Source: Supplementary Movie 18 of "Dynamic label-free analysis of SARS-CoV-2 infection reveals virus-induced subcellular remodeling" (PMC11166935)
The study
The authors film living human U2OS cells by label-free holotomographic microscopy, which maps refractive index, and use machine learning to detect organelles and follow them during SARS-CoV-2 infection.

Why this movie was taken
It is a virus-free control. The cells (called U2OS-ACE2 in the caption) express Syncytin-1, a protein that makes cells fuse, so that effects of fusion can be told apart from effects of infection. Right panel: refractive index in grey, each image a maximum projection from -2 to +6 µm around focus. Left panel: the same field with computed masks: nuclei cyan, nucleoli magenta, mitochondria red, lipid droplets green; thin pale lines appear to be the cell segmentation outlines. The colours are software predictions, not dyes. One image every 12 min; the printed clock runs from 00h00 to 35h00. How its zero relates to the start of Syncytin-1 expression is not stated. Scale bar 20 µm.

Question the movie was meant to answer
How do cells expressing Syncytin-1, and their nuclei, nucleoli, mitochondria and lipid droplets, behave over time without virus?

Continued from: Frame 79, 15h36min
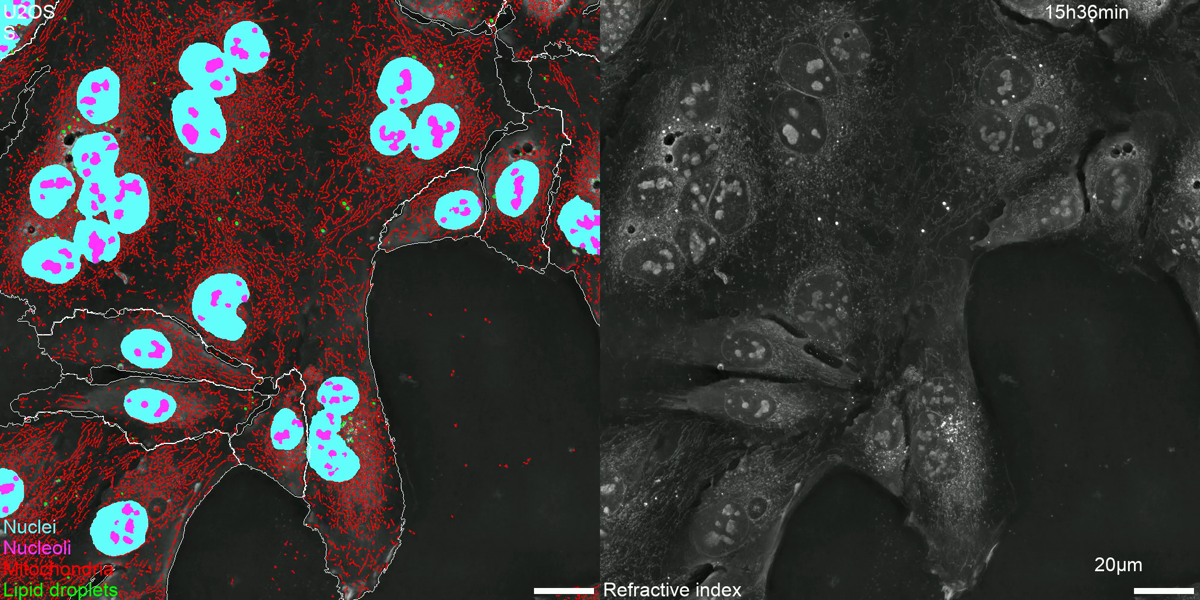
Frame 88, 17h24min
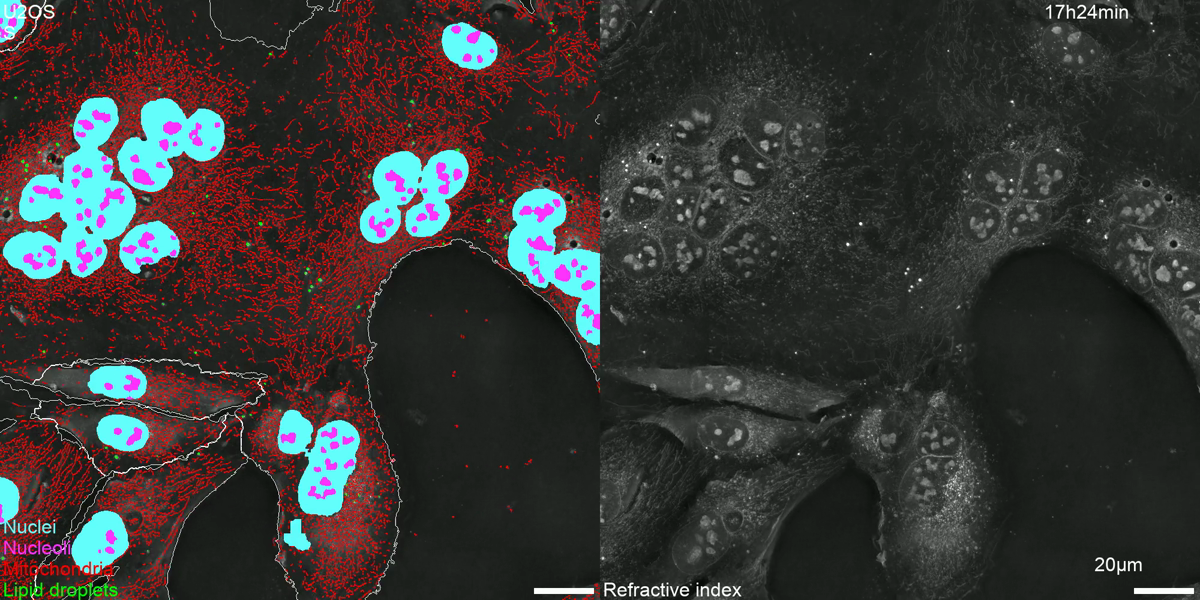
The syncytium is recruiting new cells at its edge and gathering its nuclei at the same time. The small cell at the top of the large gap loses its border for good by 16h24, and by 16h48 its nucleus has turned the triad into a tight tetrad. The border to the vacuolated cell and the right-edge group disappears next, by 16h48, as a nucleus enters from the top. Roughly 20 nuclei now appear to share one outline.

The separate clusters are beginning to merge: the chain of three moves about 23 µm and the large nucleus from the dense mass about 31 µm to join the left cluster, probably as linked microtubule asters pull together. Nuclei touch but stay distinct, nucleoli persist, and mitochondria stay short or threadlike.

The multinucleate cell beside the gap remains uncertain. Its upper border is redrawn at 16h24-16h48 and missing again from 17h12, as is the border to its small neighbour, yet its cytoplasm stays denser and the neighbour keeps its own patch of granules, so neither join is convincing. The two small cells at the lower left still stay outside.

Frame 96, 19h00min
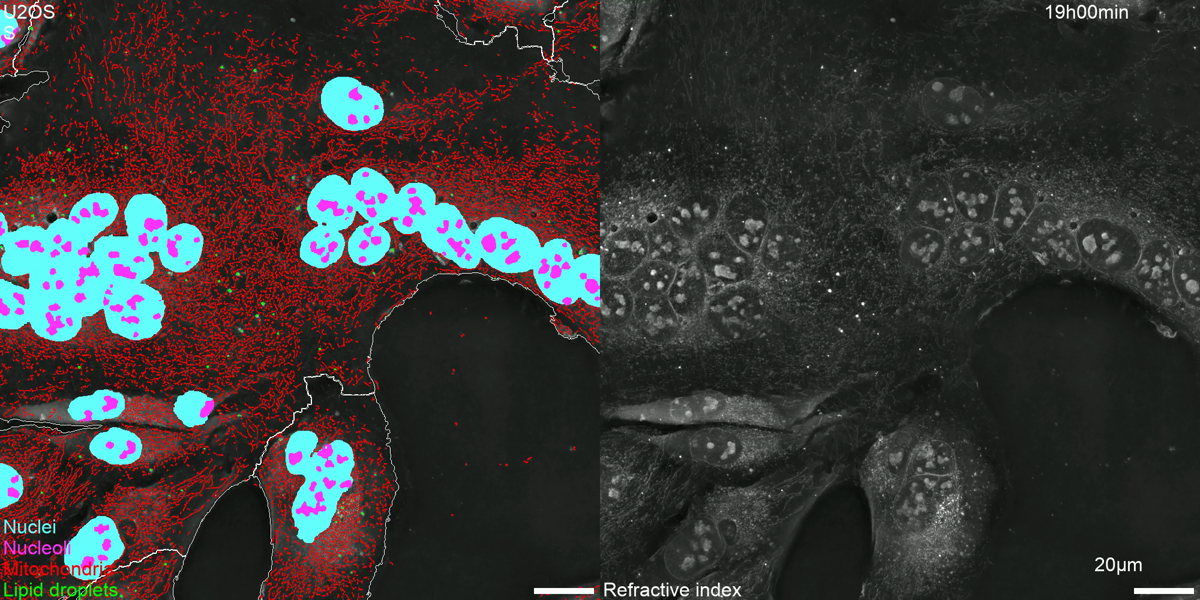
The syncytium is now pulling its outlying nuclei together. The nuclei from the right-edge group stream along the rim of the large gap: by 18h00 they form a file, and by 18h24 it touches the tetrad. Its leading nucleus travels about 40 µm. This directed movement strongly supports shared cytoplasm there, and probably reflects dynein pulling between microtubule asters, with the narrow rim forcing single file. The left cluster also tightens, and the space between it and the tetrad narrows from roughly 65 to 45 µm, although the whole sheet is drifting too. Seams remain between packed nuclei, and nucleoli persist. Short mitochondria spread more evenly through the once-sparse central cytoplasm.

The multinucleate cell beside the gap again has an upper border, so it is probably still separate from the main syncytium. Its small neighbour's nucleus, recognisable by one heart-shaped nucleolus, has been pressed against its nuclei, but a thin seam and a separate patch of granular cytoplasm remain, so crowding is at least as likely as fusion. The upper daughter loses its upper outline from 18h00 but stays denser than the syncytium, so mixing is unproven; its extra "nucleus" is probably a mask error.

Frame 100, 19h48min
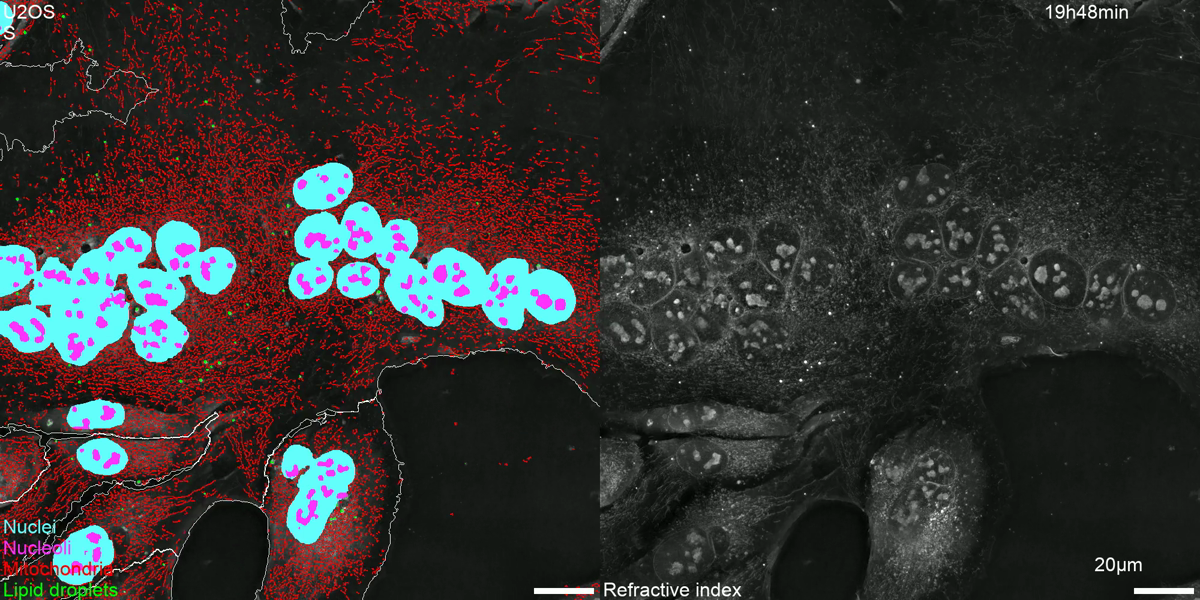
The syncytium is still pulling its nuclei inward while its free edge spreads. The isolated upper nucleus travels steadily toward the tetrad, halving their centre-to-centre separation from roughly 34 to 17 µm. The right-hand file follows, and its last nucleus comes fully into view. The left cluster also approaches the tetrad, from about 46 to 32 µm. This convergence fits dynein pulling between linked microtubule asters, though actomyosin flow could contribute. Nuclei remain separate, with nucleoli intact.

Mitochondria retreat with them, thinning along the upper margin and crowding around the nuclei; some in the thinnest cytoplasm may escape detection. Meanwhile the rim advances about 26 µm into the large gap, probably by actin-driven spreading, since the cells below barely shift. The file stays single even as that rim widens, so my explanation that a narrow rim forced it looks incomplete.

The dense multinucleate cell and the two daughters keep their nuclei apart from this gathering, suggesting they remain unfused. The upper daughter's extra "nucleus" vanishes from the mask, confirming the error.

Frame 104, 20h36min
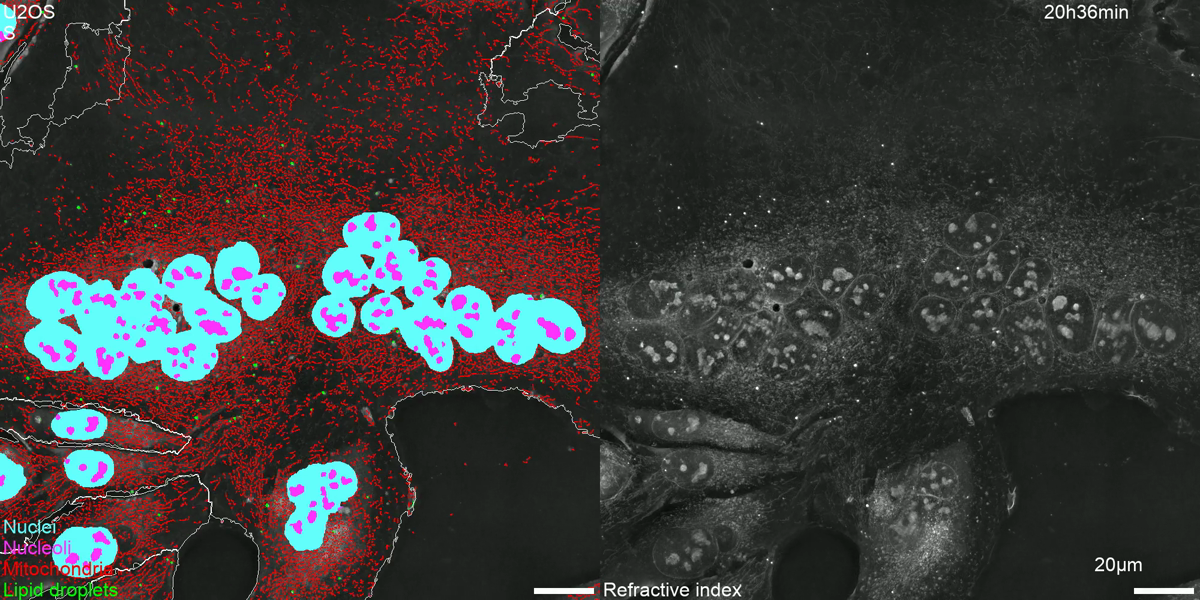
The syncytium is still packing its nuclei together, but gathering has slowed. The upper nucleus finishes its approach, touching the tetrad by 20h12 and then settling between its two upper nuclei. The left cluster keeps following: its leading nucleus closes from about 33 to 25 µm from the nearest nucleus of the right group. Short mitochondria fill the remaining space, so nothing evident blocks eventual contact. Nucleoli persist, and visible seams suggest that the nuclei adjoin without fusing.

The rim advances roughly 13 µm farther into the large gap while the nearby nuclei shift about 11 µm the same way. My explanation of local rim spreading therefore looks incomplete; bulk flow of the syncytium, probably driven by actomyosin and edge traction, also contributes.

The border to the dense multinucleate cell vanishes from 20h24, so it may be joining. Yet its cytoplasm stays denser and its nuclei hold their position, and earlier border losses reversed. The upper daughter remains outlined and denser than the syncytium.

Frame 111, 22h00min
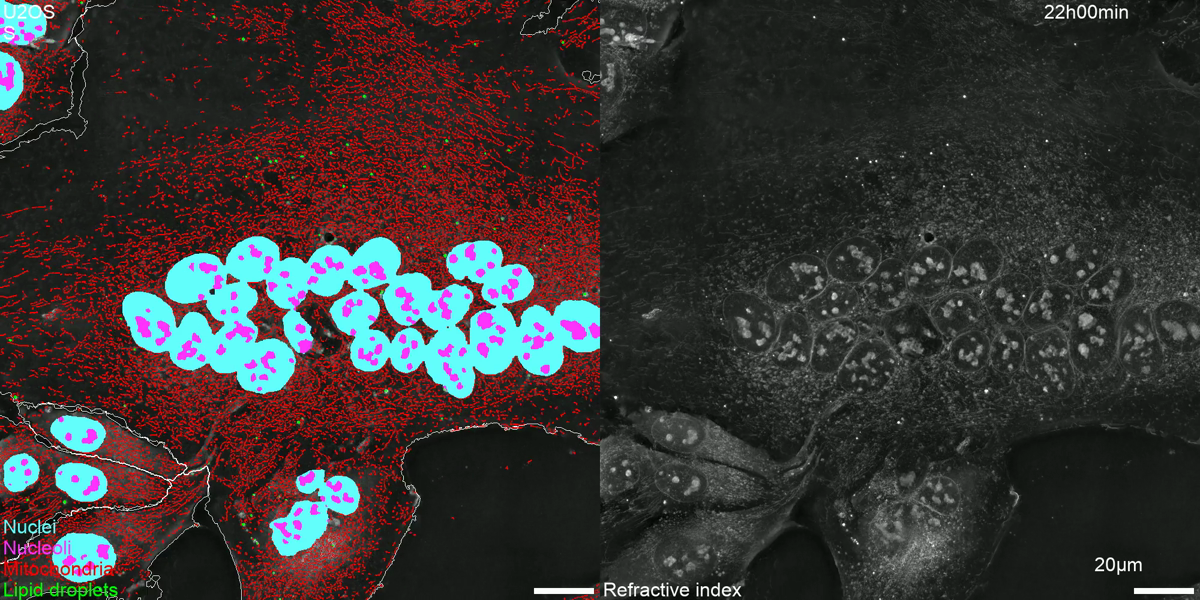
The syncytium has finished gathering its nuclei: its left cluster closed the remaining 25 µm and met the right group between 21h12 and 21h36, making one band of about 22 nuclei. The left nuclei travelled roughly 30-45 µm while the right group's lower file shifted much less, so drift alone cannot explain the merger. Dynein pulling between joined microtubule asters remains likely, with cytoplasmic flow possibly helping.

The crowded left cluster opens into two rows around a narrow middle. In some virus-induced syncytia, nuclei line up in rows beside microtubule bundles and centrosomes, so a shared organising axis may lie here. Nuclei keep their seams and nucleoli. One between the rows loses much of its mask but is still a round, low-index body with bright nucleoli, so it is probably more dilute or at another height rather than lost.

Mitochondria thin behind the departing nuclei, leaving long, aligned threads. The dense multinucleate cell still lacks an upper border, but its main nuclei stay put. Its small neighbour emerges above them with its own rounded margin, granules and single nucleus, so those two probably never fused; the daughters stay outlined.

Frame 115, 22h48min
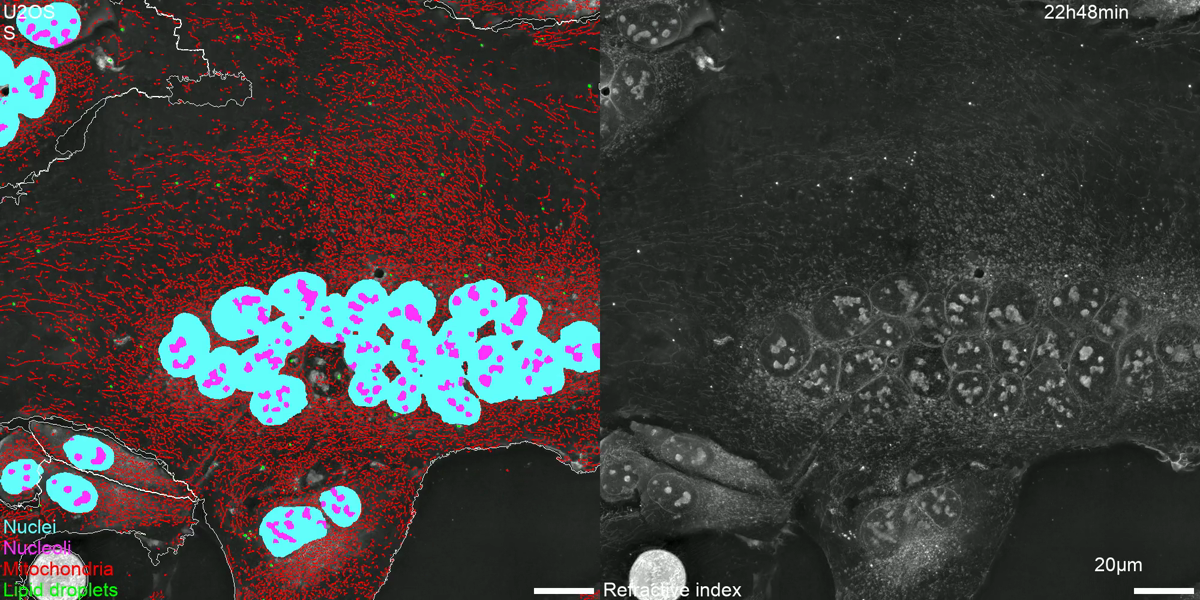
The unfused cells keep cycling while the syncytium's nuclei stay in interphase. The single-nucleus cell at the lower left abandons its spread shape, pulling into a dense spindle by 22h24 and a smooth sphere about 19 µm wide by 22h36. This probably marks mitotic entry, as in earlier divisions, although no chromosome plate is visible, so detachment or early death remains possible. The syncytium's nuclei keep their nucleoli, consistent with this cell having separate cytoplasm.

The syncytium compacts its nuclear band: left-hand nuclei move about 15-20 µm toward the right group, closing gaps between rows. A vacuole and nearby debris travel the same way, so bulk flow, probably driven by actomyosin, contributes alongside any dynein pulling. Mitochondria thin further behind the band and remain as aligned threads.

The central nucleus without a mask is still a round, low-index body containing nucleoli. A neighbouring multinucleate cell comes farther into view at the upper left, still outlined separately.

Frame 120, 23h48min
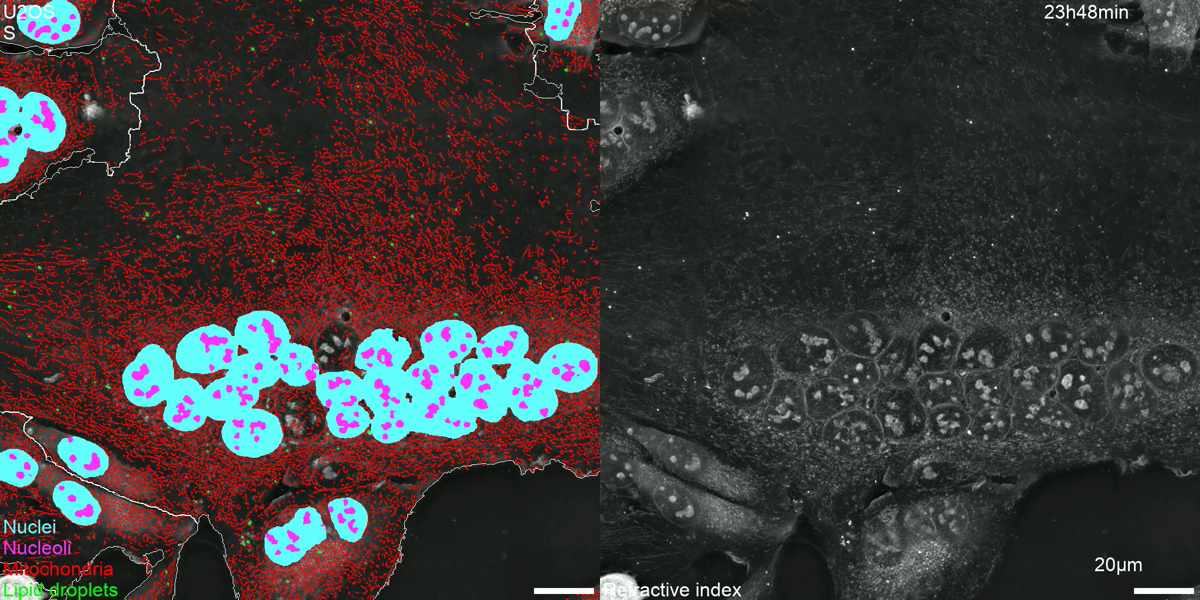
The syncytium now carries its nuclear band as a unit, with gathering essentially over. Nuclei at both ends and the vacuole beside them travel about 16-19 µm in the same direction, toward the large gap and leftward, with their packing little changed. Shared motion of nuclei and vacuole points to bulk cytoplasmic flow, probably actomyosin-driven, more than to motors pulling individual nuclei. The gap's rim advances less, so this is not simply the whole sheet drifting.

A second nucleus, next to the vacuole, loses its mask by 23h48 yet remains round and low-index with bright nucleoli. Some nuclei are probably more dilute or lie at another height; neither looks lost.

The small single-nucleus cell slides out from beside the dense multinucleate cell and stretches along the syncytium's edge. By 23h48 it is a narrow strip between the two, carrying the same heart-shaped nucleolus, and low-index clefts mark its margins. Both it and the multinucleate cell are therefore evidently still unfused.

The rounded lower-left cell split into two dense bodies by 23h12, supporting mitosis, before leaving view. A dense, nucleated cell enters at the upper right, outlined separately, as a possible recruit.

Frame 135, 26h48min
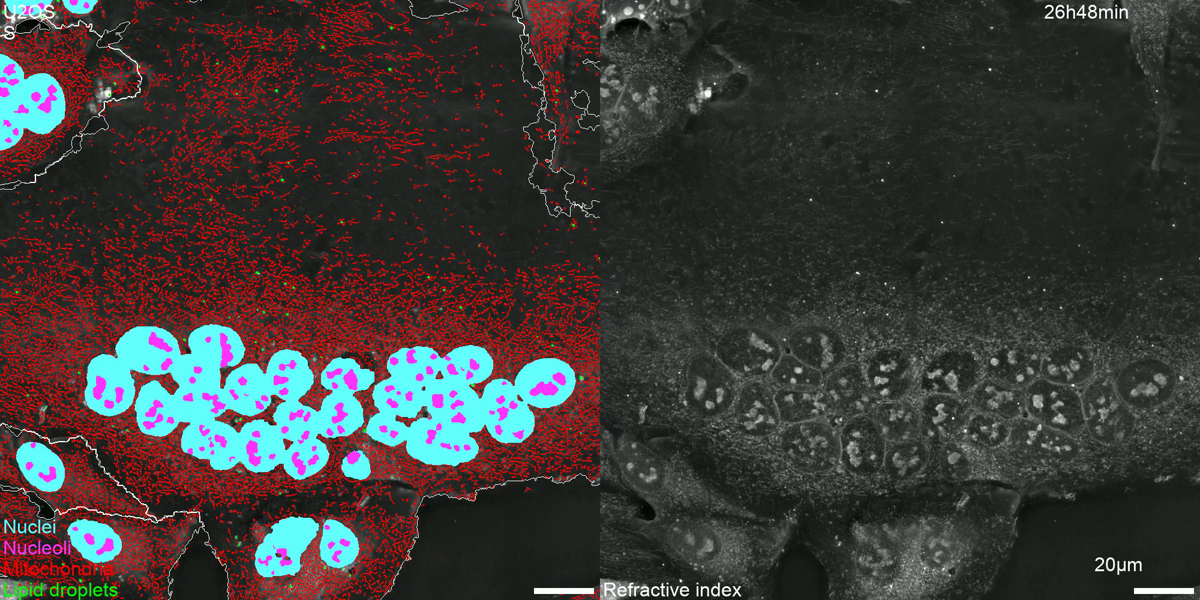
The syncytium has settled into a nearly stationary state, with its flow largely spent. The left end of the nuclear band drifts only about 13 µm and the right end about 6 µm over three hours, compared with 16-19 µm in the previous hour. The nuclei loosen and shuffle slightly but stay together, so the cluster persists without fast flow, probably anchored by shared microtubules and crowding. Their seams and nucleoli remain, with no sign of mitosis. Both nuclei that had lost their masks are detected again, confirming that they were never lost.

Mitochondria form a dense halo along the band while the upper cytoplasm stays sparse, so the syncytium keeps an organelle-rich centre and a thin periphery.

Contact still does not guarantee fusion. A clearer low-index cleft now separates the dense multinucleate cell, and the two daughters stay outlined as their nuclei move apart. The upper-right cell extends a tapering process along the syncytium as its nucleus leaves view, without evident merging. The small nucleus just below the band belongs to the small stretched cell, which now lies against or partly beneath the syncytium; its single nucleolus stands out, but its own margins are hard to see, so late fusion cannot be excluded.

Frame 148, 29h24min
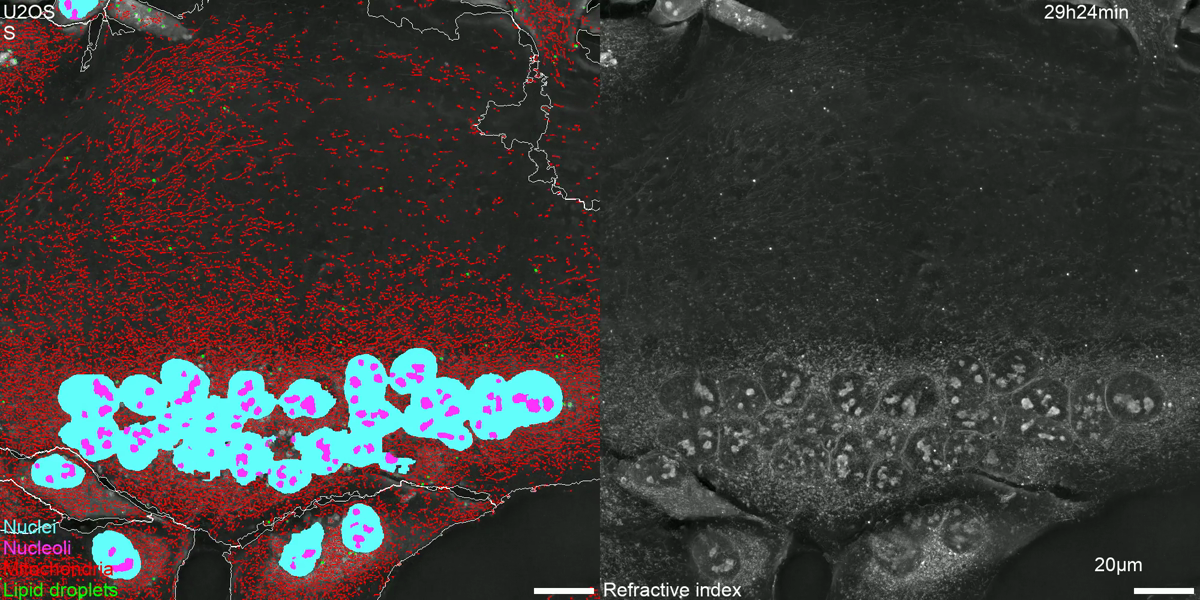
The syncytium keeps rearranging its nuclei internally, so calling its flow largely spent was premature. An upper nucleus near the left end travels about 18 µm by 28h00, then shifts mostly toward the daughters, while the right end moves only about 7 µm overall. Such uneven motion suggests local cytoplasmic flow and motor pulling rather than drift of the whole sheet. By 28h36 the middle of the band opens into two rows around a strip of cytoplasm with mitochondria, which fits the proposed shared microtubule axis but does not prove it. Nucleoli persist, with no sign of mitosis.

Neighbours still resist fusion. The dense multinucleate cell extends along the syncytium's rim, a cleft and redrawn border between them. The upper-left multinucleate cell withdraws from view with its nuclei. The syncytium probably spreads into the vacated space, where mitochondria form long, aligned threads. The upper-right cell's process retracts without merging, and a dense, tapered cell enters at the top, apparently separate.

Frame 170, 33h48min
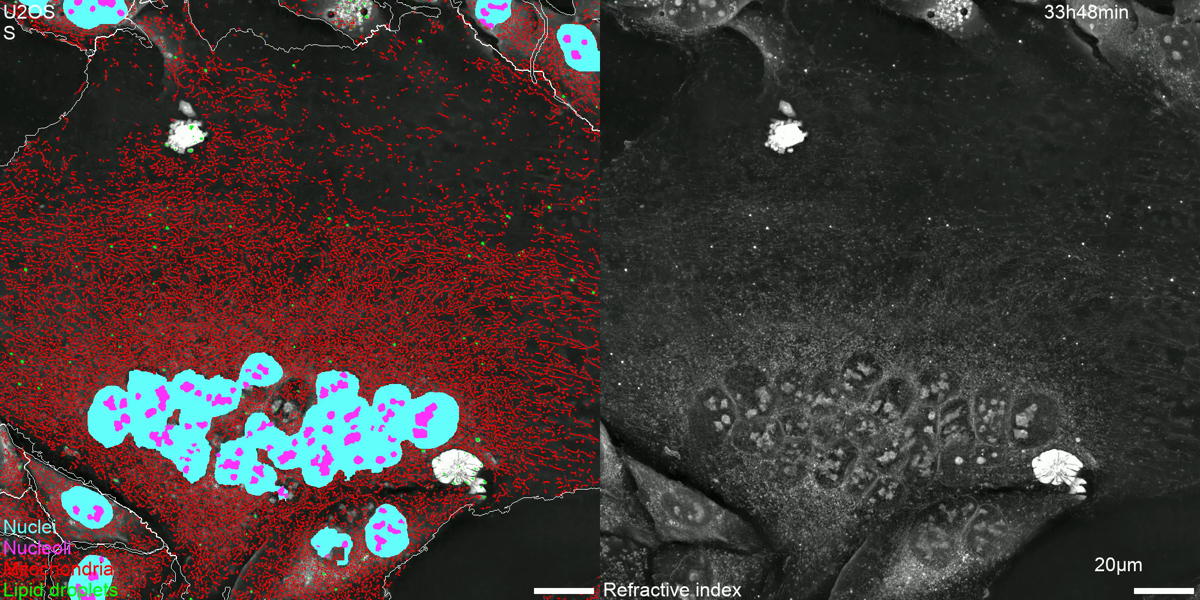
The syncytium contracts its nuclear band again, mainly from the right. The band changes little until 31h36, then its right end moves about 25 µm inward by 33h00 before slowing; overall, the band shortens from roughly 165 to 125 µm. A dense lobed body beside it barely moves once formed, so this is internal transport rather than whole-sheet drift, probably dynein pulling with actomyosin flow. Nucleoli and seams persist, and the unmasked central nucleus is still visible. Mitochondria spread farther above the band and align as threads behind its departing right end.

That lobed body is the small single-nucleus cell wedged below the band. It stays stretched until 31h24, thickens into a dense wedge by 31h36-31h48 and is a compact, beaded clump from 32h00. Such abrupt collapse into blebs, without division, is probably death, and it shows that this cell had kept its own membrane. The tapered cell at the top follows a similar course, a bright spindle by 32h24 and a granular clump by 33h00.

The syncytium spreads into the space between the daughters and the multinucleate cell, while its upper-left margin probably retracts. The latter cell's border disappears again, but the remaining cleft leaves fusion unproven.

